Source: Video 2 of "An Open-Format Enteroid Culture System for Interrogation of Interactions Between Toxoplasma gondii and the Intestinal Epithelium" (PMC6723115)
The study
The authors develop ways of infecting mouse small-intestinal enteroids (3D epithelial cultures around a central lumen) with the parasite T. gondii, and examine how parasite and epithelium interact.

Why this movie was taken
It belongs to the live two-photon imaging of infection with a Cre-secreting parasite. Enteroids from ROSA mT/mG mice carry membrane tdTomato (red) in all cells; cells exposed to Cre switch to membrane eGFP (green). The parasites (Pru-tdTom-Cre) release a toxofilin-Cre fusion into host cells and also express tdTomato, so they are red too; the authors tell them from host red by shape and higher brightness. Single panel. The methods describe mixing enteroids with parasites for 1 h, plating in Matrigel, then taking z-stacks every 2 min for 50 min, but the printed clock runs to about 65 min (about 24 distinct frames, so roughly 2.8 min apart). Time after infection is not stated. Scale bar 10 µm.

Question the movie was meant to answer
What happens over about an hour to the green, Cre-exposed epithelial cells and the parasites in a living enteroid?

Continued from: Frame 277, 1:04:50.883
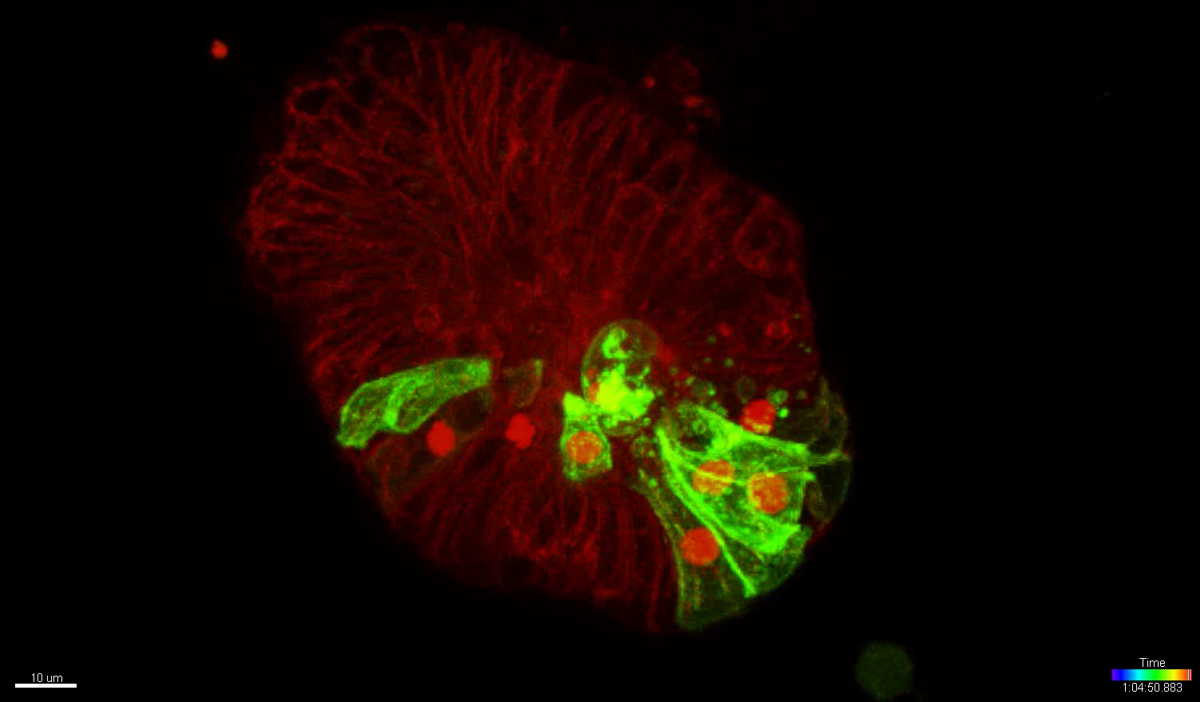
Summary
The enteroid is a closed columnar epithelium. In it, eGFP marks cells that received Cre, or their descendants, while tdTomato outlines the others and fills the parasites. Recombined cells are present at the start, so Cre delivery probably preceded the movie by hours. In the first 17 minutes, the marked cell nearest the centre rounds and then re-extends, a reversible change, and a tdTomato body at the brightest cell's flank slides out from its outline while that cell is still whole. Between about 17 and 25 minutes, the brightest marked cell contracts, loses its basal process and blebs. By 34 minutes it has become a swollen, eGFP-bounded balloon, which probably holds the cell's own tdTomato body, and scattered small vesicles. This looks like apoptotic fragmentation with a lytic phase, but the death pathway is unproven. The vesicles then thin out. The balloon keeps its size until about 51 minutes, then its debris-facing wall fades and by 62 minutes appears open. Adjoining marked cells fold, reopen and straighten, keeping their bodies; some of this may be tissue turning through the imaged volume. The wider epithelium dents from about 45 minutes, most deeply near 53-56, and partly recovers, so death stays local.

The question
The movie answers this partly. Marked cells have different fates: one breaks down within minutes, while several others, some apparently carrying parasites, deform but survive the hour. Intact cells at 16:57, the balloon and vesicles at 33:51, and surviving neighbours at 50:45 and 1:04:50 show this best. The probable parasites mostly move with the tissue, and no egress or new invasion is visible, although events between frames could be missed. The dying cell was probably infected, because a tdTomato body stays with it from the start and passes into the balloon, but the movie cannot show whether infection caused the death or how often this happens. It has one enteroid, no uninfected control, no death marker and an unknown infection time.

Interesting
First, eGFP and apparent infection do not match. Of two isolated, lobed bodies, one lies in a weakly marked cell and the other among cells with no detectable eGFP, while the far marked cell shows no clear body. Failed or delayed recombination, and injection without invasion or inheritance (both known from other work, PMC3406079), could explain this. I am moderately confident of the mismatch. Vacuole-membrane staining, 3D segmentation and longer tracking from infection would test it.

Second, the dying cell's balloon stops swelling, holds its size for about 20 minutes with a probable parasite body inside, and then seems to open. Its membrane may reseal or reach osmotic balance before failing. The plateau is clear, the opening likely, and the mechanism a guess. Whether the enclosed parasites survive is unknown. Permeability dyes, a parasite viability reporter, caspase-3/7 and gasdermin D reporters, and caspase inhibitors would help.

Third, marked neighbours form a pocket and wedge toward debris and the exposed body at about 51-62 minutes. This could be wound closure or engulfment, which might pass parasites between cells; enterocytes engulf infected neighbours in newborn mice (PMC10837083). Confidence is low because overlap could mimic it. Faster 3D imaging with F-actin and pH-sensitive debris labels, plus Rac inhibition, would distinguish these.

